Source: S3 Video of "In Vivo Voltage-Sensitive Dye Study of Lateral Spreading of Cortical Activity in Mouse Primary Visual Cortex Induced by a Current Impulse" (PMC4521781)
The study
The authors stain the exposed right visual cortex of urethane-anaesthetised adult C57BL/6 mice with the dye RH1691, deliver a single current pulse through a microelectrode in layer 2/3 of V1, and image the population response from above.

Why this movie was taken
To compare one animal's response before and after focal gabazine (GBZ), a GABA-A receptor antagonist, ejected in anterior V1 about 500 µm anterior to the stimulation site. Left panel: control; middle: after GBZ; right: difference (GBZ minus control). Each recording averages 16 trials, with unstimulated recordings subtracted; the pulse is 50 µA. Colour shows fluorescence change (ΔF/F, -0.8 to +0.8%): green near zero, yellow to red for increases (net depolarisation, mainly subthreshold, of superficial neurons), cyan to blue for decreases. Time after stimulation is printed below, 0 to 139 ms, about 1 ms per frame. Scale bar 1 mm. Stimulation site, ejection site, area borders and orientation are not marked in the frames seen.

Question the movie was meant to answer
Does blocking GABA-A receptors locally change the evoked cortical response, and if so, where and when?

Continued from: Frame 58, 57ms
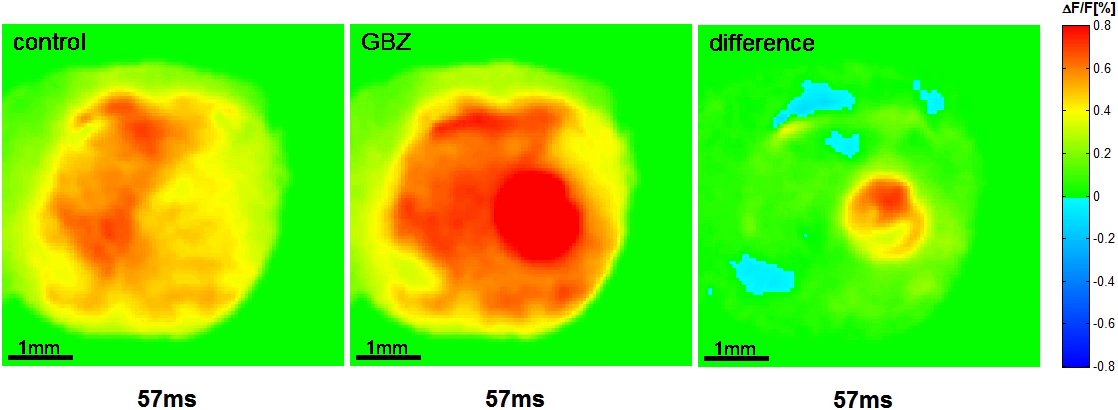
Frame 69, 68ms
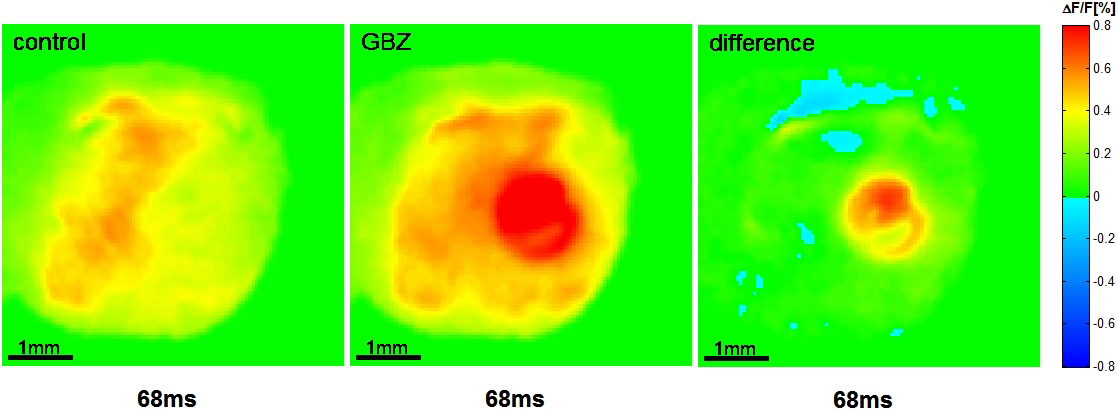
The disinhibited core is now visibly starting to repolarise, but its extra depolarisation outlasts the fading response around it. From about 61 ms, a narrow strip inside the core drops just below 0.8% and widens, and the rim pulls in slightly. This fits the decline suspected at 57 ms, though the strip lies where the gain was already weakest, so vessels or uneven staining may decide where it appears first. Meanwhile, the electrode focus in control slips to about 0.35%, and tissue around the gabazine core falls to roughly 0.5-0.6%.

The difference stays near 0.7% at its peak, so the core and control fall by similar amounts while the gabazine-dependent component persists. Recurrent excitation, perhaps with slow NMDA-receptor currents, could sustain it; in disinhibited hippocampal cultures, AMPA receptors are essential for paroxysmal depolarisations and NMDA receptors strengthen them (PMC10341462).

One patch of cortex more than 2 mm from the core, on the side away from the second population, still depolarises slightly, to about 0.45% in both conditions. Its deficit there disappears as the gabazine response catches up, suggesting delayed spread rather than suppression.

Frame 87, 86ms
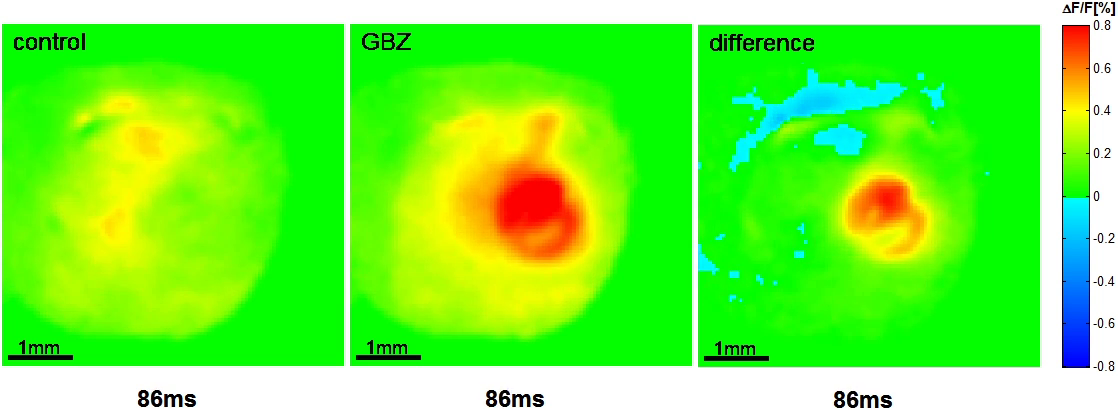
Intact cortex is repolarising faster than the disinhibited core, so gabazine's effect is now mainly longer-lasting depolarisation. From 68 to 86 ms the control electrode focus falls to about 0.25%, and the brighter control areas fade to roughly 0.4%. The peak difference nevertheless creeps up to about 0.75%, implying that the clipped core only eases to just over 0.9%. Recurrent excitation, perhaps with NMDA-receptor currents, probably still sustains it.

Within the core, decay is uneven: the side where gain has been strongest stays above 0.8%, while the opposite crescent slips to about 0.65-0.7%. Residual inhibition could be greater there, although dye or vessels may shape the pattern. The zone's edge still does not advance.

A narrow bridge crosses the site of the second population and ends in a patch at its outer side, about 1.2 mm from the core. Both hold near 0.5%, with a persistent gain of about 0.15-0.2%. Continued firing in the core may therefore be prolonging activity along the same V1 output pathway that recruited this population early. The deficit at the cortical margin adjoins a thin positive strip, suggesting vessel or alignment effects more than suppression.

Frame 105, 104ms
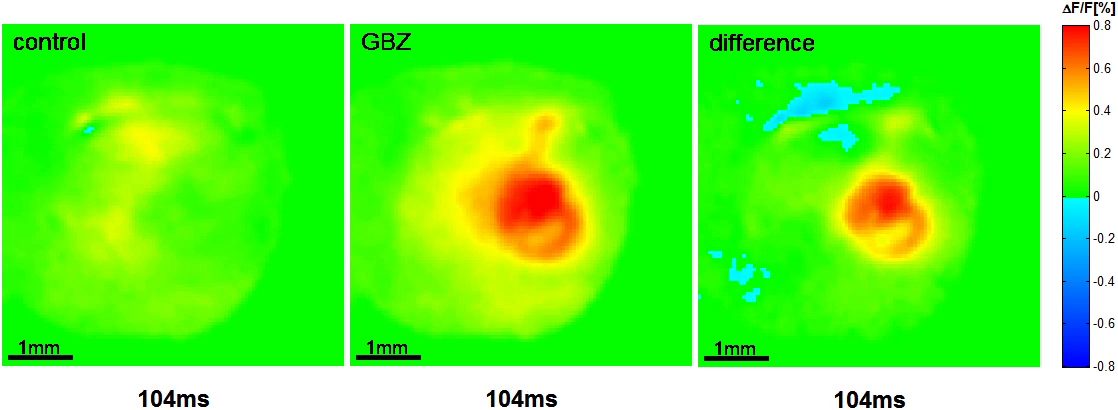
The disinhibited core is now losing depolarisation at about the same slow pace as the tissue around it, so gabazine's extra component persists almost unchanged. From 86 to 104 ms the control electrode focus fades to roughly 0.15%, while the part of the gabazine core above 0.8% shrinks steadily and its opposite crescent slips to about 0.6%. The difference peak stays near 0.75%, implying about 0.85% in the core. Such slow decay fits recurrent excitation weakening gradually, probably with slow NMDA-receptor currents, rather than an abrupt shut-off by remaining inhibition.

Outside the core, control neurons repolarise slightly faster than gabazine-treated ones. The second population and the patch at its outer side reach a gain of about 0.2-0.3%, and a diffuse gain of roughly 0.15-0.2% develops on another side of the core, over the cortex, probably anterior, whose activity peaked late. Continued firing in the core could supply this weak drive through horizontal and V1-to-extrastriate axons, although the diffuse part is small enough for baseline drift. The strong zone's edge and its weaker interior stay put, so strong disinhibition remains local.

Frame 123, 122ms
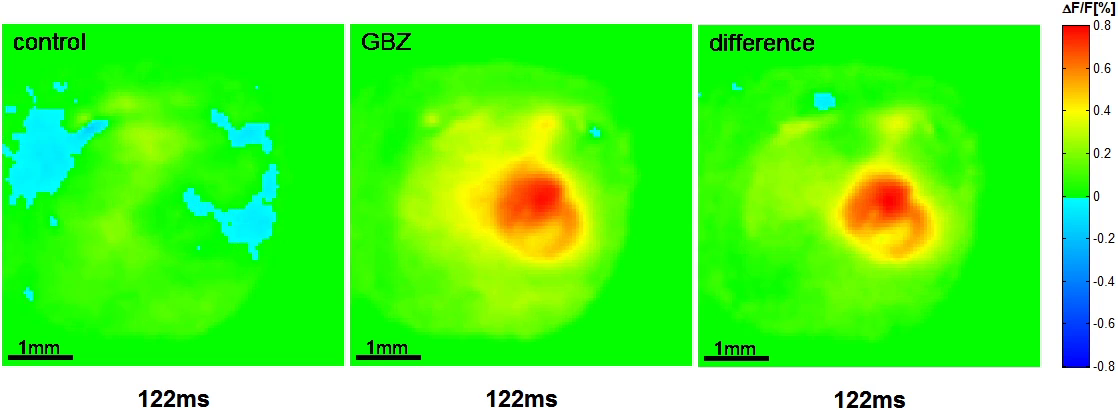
Intact cortex has almost finished repolarising, so the depolarisation left in the disinhibited core is now nearly all gabazine-dependent. From 104 to 122 ms the control focus falls to about 0.05%, while the gabazine core eases to a peak near 0.75-0.8%, back within the readable scale. The difference stays between 0.75% and 0.8%, so control and core lose similar amounts while the extra component does not decay. Recurrent firing with slow NMDA-receptor currents remains a plausible support, but the dye cannot identify the current.

Parts of control cortex, including tissue beside the focus on the arm side, drift just below zero. Slow GABA-B inhibition, after-hyperpolarisation or fading network drive could cause this, yet a similar patch at the distant margin makes baseline drift equally plausible.

The second population and its outer patch fade in both conditions, but faster in control, so their gain rises to about 0.3%. The diffuse gain on the probably anterior side also rises, to 0.15-0.25%, for the same reason. The core's edge still does not advance.

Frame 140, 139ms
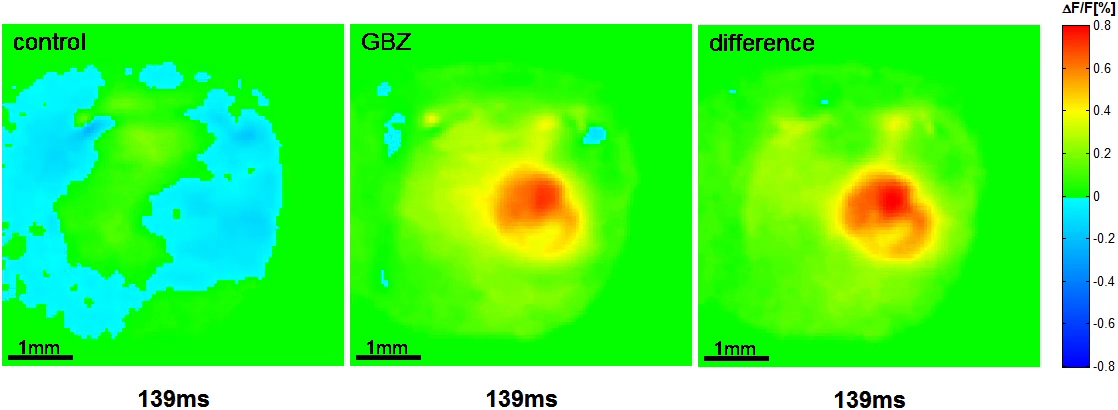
Intact cortex has finished its response and is slipping slightly below baseline, while the disinhibited core is still depolarised when the recording ends. From 122 to 139 ms, control values just below zero spread steadily to include the electrode focus, mostly no lower than -0.1%. The second population and the late-peaking cortex stay weakly positive. GABA-B inhibition, after-hyperpolarisation or a lull in network activity could cause the undershoot, but its breadth, also reaching the margins, fits slow baseline drift just as well. One other animal in the study also went negative, starting in V1, whereas another stayed slightly positive, so the undershoot varies between recordings.

The gabazine core eases only to about 0.7%, and its opposite crescent to roughly 0.45-0.5%. The difference peak stays near 0.75-0.8%, now partly because control has gone negative, so the last stretch overstates how well the extra depolarisation is sustained. The same applies to the gains outside the core, about 0.3% at the second population and 0.2-0.25% on the probably anterior side.

Overall, gabazine left the onset unchanged, amplified the response locally from about 10 ms, and prolonged it within a zone whose edge hardly moved after about 40 ms and whose peak settled about half a millimetre from where the response began. GABA-A inhibition therefore appears to limit mainly local response size and duration.

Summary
In mouse V1, a current pulse excites axons and cells near the electrode. Horizontal axons carry mostly subthreshold excitation outward, while recruited interneurons normally curb it through GABA-A receptors. In both conditions, RH1691 showed a focus of depolarisation from about 2 ms, steepening by 7 ms. A second population about 0.7 mm away, probably lateral extrastriate cortex, was clear by 12 ms, and another about 2 mm away rose from around 25 ms. In control, the brightest part of the focus levelled off near 0.6% by 17 ms. Cortex around it, probably V1, began falling around 30 ms while activity farther out peaked only at 45-50 ms; the focus was near baseline by 122 ms.

After gabazine, the onset was unchanged. Extra depolarisation appeared from about 10 ms, reached nearly 0.4% by 21 ms and spread into neighbouring tissue until about 40 ms, its peak settling about 0.5 mm from where the response began. A core about 1.4 mm wide then outlasted the surrounding response and was still near 0.7% at 139 ms. Probably, disinhibited recurrent excitation with slow NMDA-receptor currents sustained it.

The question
Yes: after gabazine the evoked response was locally larger and much longer. The gain is hinted at from 10 ms, plain at 17-21 ms, and largest from 68 to 139 ms. It is strongest beside the electrode rather than at it: the spot where the response began gains only about 0.25% by 42 ms, against nearly 0.7% at the peak. The 0.5 mm offset matches the reported spacing of ejection and stimulation sites, and its direction is probably anterior. Farther away, gains were weaker and closer to baseline drift.

The movie answers "where and when" clearly for this animal, but the cause only partly. The ejection site and orientation are unmarked, so the match to drug position is inferred. Clipping hides the gabazine peak from about 19 to 113 ms and parts of control, at the second population and beyond, from about 20 to 50 ms, although the difference panel still reads there. Baselines differ at 0 ms, and no vehicle or washout is shown.

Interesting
1. The strong-gain zone keeps a steep, nearly round edge from about 40 to 139 ms. It could mark gabazine's effective reach, which the 0.5 mm offset favours, or a surround of intact inhibition; rapid interneuron responses are known to restrain laterally spreading cortical activity (PMC6462485). The stationary edge is certain, its cause is not. Test: vary the ejected volume, co-eject a fluorescent tracer and move the stimulating electrode.

2. The difference peak stays near 0.7-0.8% from about 57 ms while control decays. This could be a self-sustaining state resembling an epileptiform discharge. I am moderately confident in the persistence, although late negative drift in control inflates it, and unsure of the mechanism. Test: record longer with spiking electrodes, and add an NMDA-receptor antagonist.

3. Control cortex around the electrode falls from about 30 ms while the neighbouring band is still active, and another animal in this study shows a similar V1 decrease from about 34 ms. Gabazine prevents the fall inside its zone, so GABA-A inhibition probably drives part of it. I am fairly confident in the contrast, less in the area names. Test: map area borders and measure inhibitory currents on each side.

4. The second and distant populations appear in both conditions with little early gain, suggesting that axonal routes set where activity goes while local inhibition sets its size and duration. Latency and distance fit LM for the second population: in 33 mice LM responded at about 8 ms (PMC4751260). Test: trace axons and silence each patch.

